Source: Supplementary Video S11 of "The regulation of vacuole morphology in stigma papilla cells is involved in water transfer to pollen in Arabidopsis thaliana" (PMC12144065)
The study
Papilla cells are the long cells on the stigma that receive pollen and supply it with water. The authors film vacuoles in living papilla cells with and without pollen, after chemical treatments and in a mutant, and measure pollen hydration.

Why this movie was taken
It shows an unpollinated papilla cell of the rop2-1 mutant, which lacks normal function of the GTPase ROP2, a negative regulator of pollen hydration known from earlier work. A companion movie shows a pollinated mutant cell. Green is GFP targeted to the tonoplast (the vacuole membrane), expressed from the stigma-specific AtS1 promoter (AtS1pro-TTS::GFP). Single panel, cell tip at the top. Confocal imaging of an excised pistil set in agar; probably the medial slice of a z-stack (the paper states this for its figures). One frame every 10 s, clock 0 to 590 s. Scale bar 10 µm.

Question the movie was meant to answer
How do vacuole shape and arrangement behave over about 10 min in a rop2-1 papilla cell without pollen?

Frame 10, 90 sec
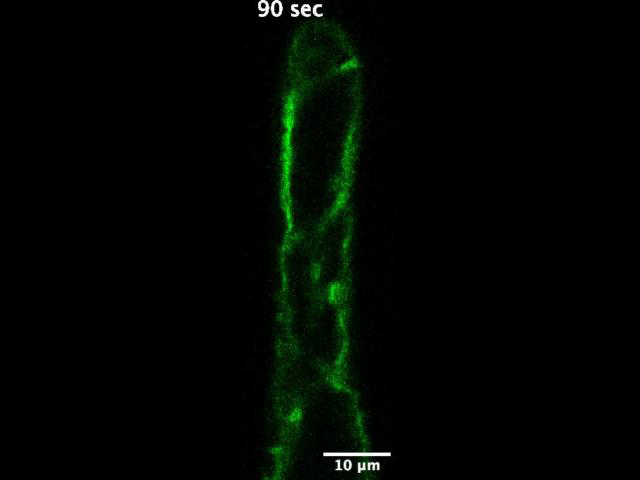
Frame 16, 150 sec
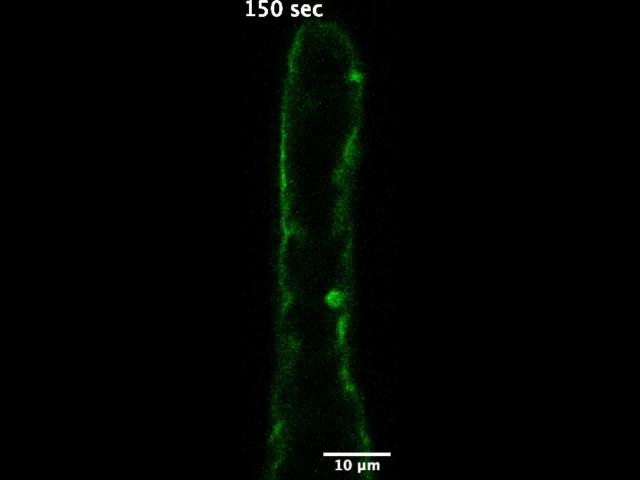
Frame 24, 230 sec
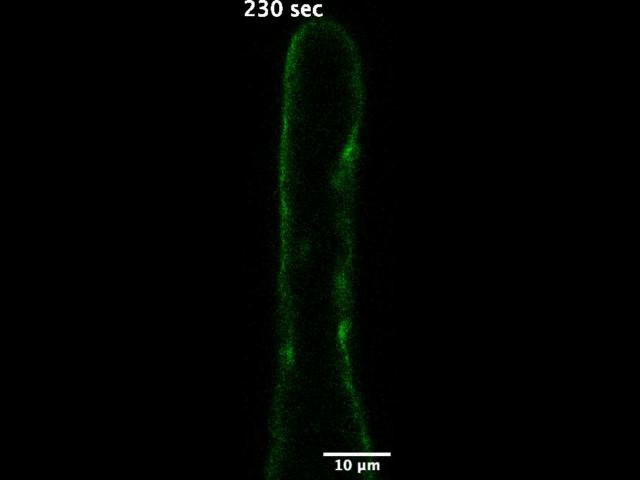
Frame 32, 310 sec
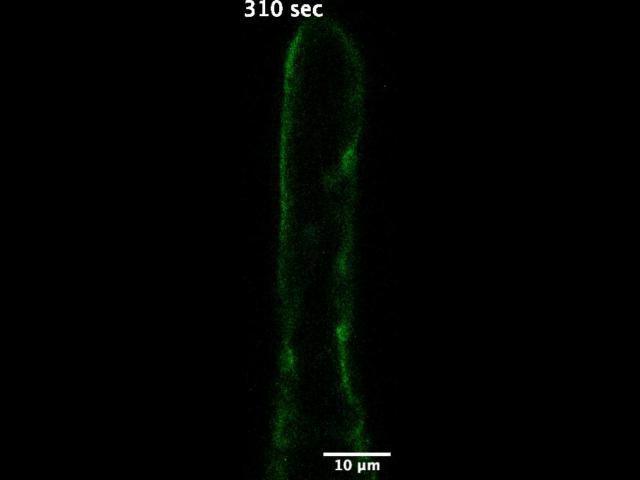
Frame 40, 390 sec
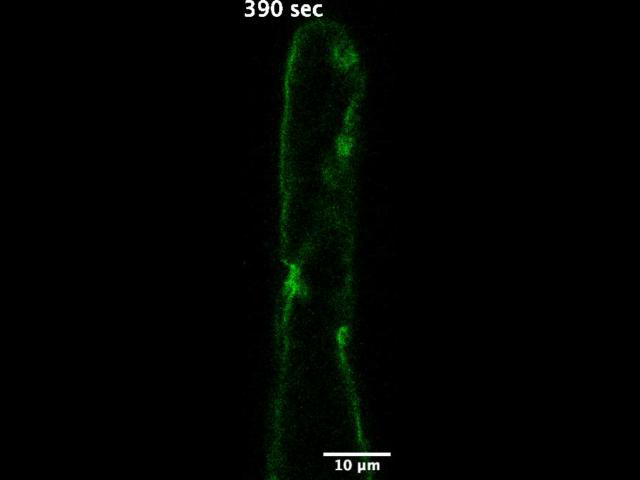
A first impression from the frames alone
Clearing of the lumen and its later re-folding both appear to run from cell base to tip. Seen: the basal bridge goes first (about 80-120 s), the mid-cell membrane shrinks to a stub (about 110-180 s), and the spot beneath the tip is last to fade (about 200 s). Activity returns in the same order: bending near the base at about 280 s, fast membrane movement in the lower-middle cell at 330-350 s, an oblique sheet in the upper half at 370-390 s, and tip folding from 390-430 s. By eye, each sequence covers roughly 45-55 µm in about 100-120 s, or about 0.4 µm/s, close to the faster fold speeds in this movie. Inference: the quiet phase may lie between two waves of changing streaming or actin activity that start at the base, rather than many independent local events. A base-to-tip supply of cytoplasm would matter because pollen lands at the outer surface near the tip. Against it: the thickened tonoplast of one upper flank clears in the opposite direction, and one upper-flank patch never clears.

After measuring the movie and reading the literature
Vacuole folds retreat baseward, pause, then return
In the one mutant stigma cell filmed, folds of the vacuole membrane drifted toward the cell base and faded, the cell went quiet for about three minutes, and at least one fold then climbed back toward the tip; other cells show folds moving either way, so two base-to-tip waves are not supported.

The finding fails in its first half and is only partly upheld in its second. In this single unpollinated rop2-1 cell (1 of 1), clearing does not run base to tip. Folds slide toward the base at 0.06-0.14 µm/s during the first 100 s, interior signal near the tip falls slightly earlier, and a mid-cell bead outlasts the tip spot.

The cell then nearly stops, from about 150 to 300 s. Movement resumes earliest near the base (about 290 s) and latest in the upper cell (350-390 s), with rank correlations of -0.64 to -0.92. Two measurements weaken this: signal-based onset does not show the order, and a surrogate test allowing for smoothness along the cell is non-significant in 11 of 12 settings. What stands is a tipward bias at 310-420 s (p=0.0005) and one fold that climbs from 45 to 28 µm from the tip at 0.43 µm/s, with upper-cell folds starting partly in parallel.

Five other movies were opened. None shows base-to-tip clearing. Mock-treated wild type (S3) has a similar lull but restarts near the tip. Including S11, tipward episodes appear in 5 of 6 cells and baseward ones in 4 of 6, or 4 and 2 after correction for 36 windows. A pollinated wild-type cell (S2) moves baseward then tipward. Movement along the axis is therefore common, goes both ways, and is peculiar neither to rop2-1 nor to unpollinated cells.

The best account is intermittent two-way movement of folds that produced one reversal in S11. Directions and the lull are seen; actin, streaming, supply to the tip and any trigger are untested. The movie is one medial slice, so folds leaving the focal plane remain the main rival. The deciding tests, z-stacks and an actin marker in more cells, cannot be run here.

The paper shows this cell in Fig. 5a, with the dim minutes unmarked, and correlates only the first 80 s. Figs 1, 2, 4 and Figs S1-S3 were also viewed; some stills in Figs 2b, 4a and S2a hint at similar lulls. Two-way organelle movement on actin is known in root hairs (PMC3953408). What is left as new is the direction and timing of tonoplast folding in papilla cells, a modest new case of a known kind.

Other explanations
1. Two base-to-tip waves (reader's inference): about 0.07. For: onset ranks; three landmarks in order. Against: baseward sliding during clearing, slight tip-first interior clearing, bead and patches out of order, conservative null 11 of 12 not significant, opposite restart in S3.

2. Folds crossing the focal plane, or slow focus change: about 0.2. For: one medial slice of five at 1 µm steps; total brightness falls with activity. Against: outline width steady; motion itself nearly stops. The deciding test, the full z-stack, is not available.

3. Independent local events that line up: about 0.13. For: conservative onset null not passed; parallel start in upper cell. Against: one trackable climbing fold and tipward bias.

4. Response to mounting or start of 488 nm scanning: overlaps with the others. S11 and S3 quieten at about 80-120 s, S7 and S2 decline early; S1 and S12 do not. No dark control, so untestable here.

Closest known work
Nearest: PMC12144065 (source; opened): same movie; reports constriction, fission and fusion, actin at constriction sites. Left as new: axial direction, the lull and its timing.

PMC3953408 (opened in excerpts): in Arabidopsis root hairs organelles move both ways along the axis, by circulation or reverse-fountain streaming on actin bundles. Same: two-way axial movement in an elongated cell. Differs: mitochondria, tip-growing cell, no lull in the passages read.

PMC4591342 (opened in excerpts; speeds from abstract): myosin-driven streaming, organelles 0.6-1.5 µm/s; our folds 0.06-0.43 µm/s.

PMC12329210 (opened in excerpts): review of actin, vacuoles and streaming.

PMC7210763 (abstract only): live imaging of pollen hydration on papillae.

Iwano et al. 2007: known only through the source paper; central vacuole moves apically after pollination in B. rapa, fixed sections.

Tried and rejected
Interior-signal onset: no clear order. Total-signal onset: leans opposite, not significant. Tip-versus-base activity cross-correlation: broad or edge-of-range. Best single axial velocity: near zero, dominated by wall signal. Conservative surrogate test of onset order: not significant in 11 of 12 settings; it keeps the trend's low frequencies and so has low power with 10-20 bins, but it means the earlier p values (down to <0.001) cannot be relied on. Asymmetry test: S11 at 200-310 s, the quiet window, gave p=0.001 with an observed value of only 0.003 because the shuffled mean was offset (-0.051), so p alone is not enough. Onset test in S12: rho 0.23-0.74 on 6 of 10 bins, not usable. My first submission said the pollinated cells showed no comparable sequence and S1 no gradient; a check found S2 baseward (100-200 s, +0.21) then tipward (310-420 s, -0.39), and S1 tipward (100-200 s, -0.40), so both statements are withdrawn. Bleaching, lateral drift and repeated frames rejected as sole causes; focus not excluded.

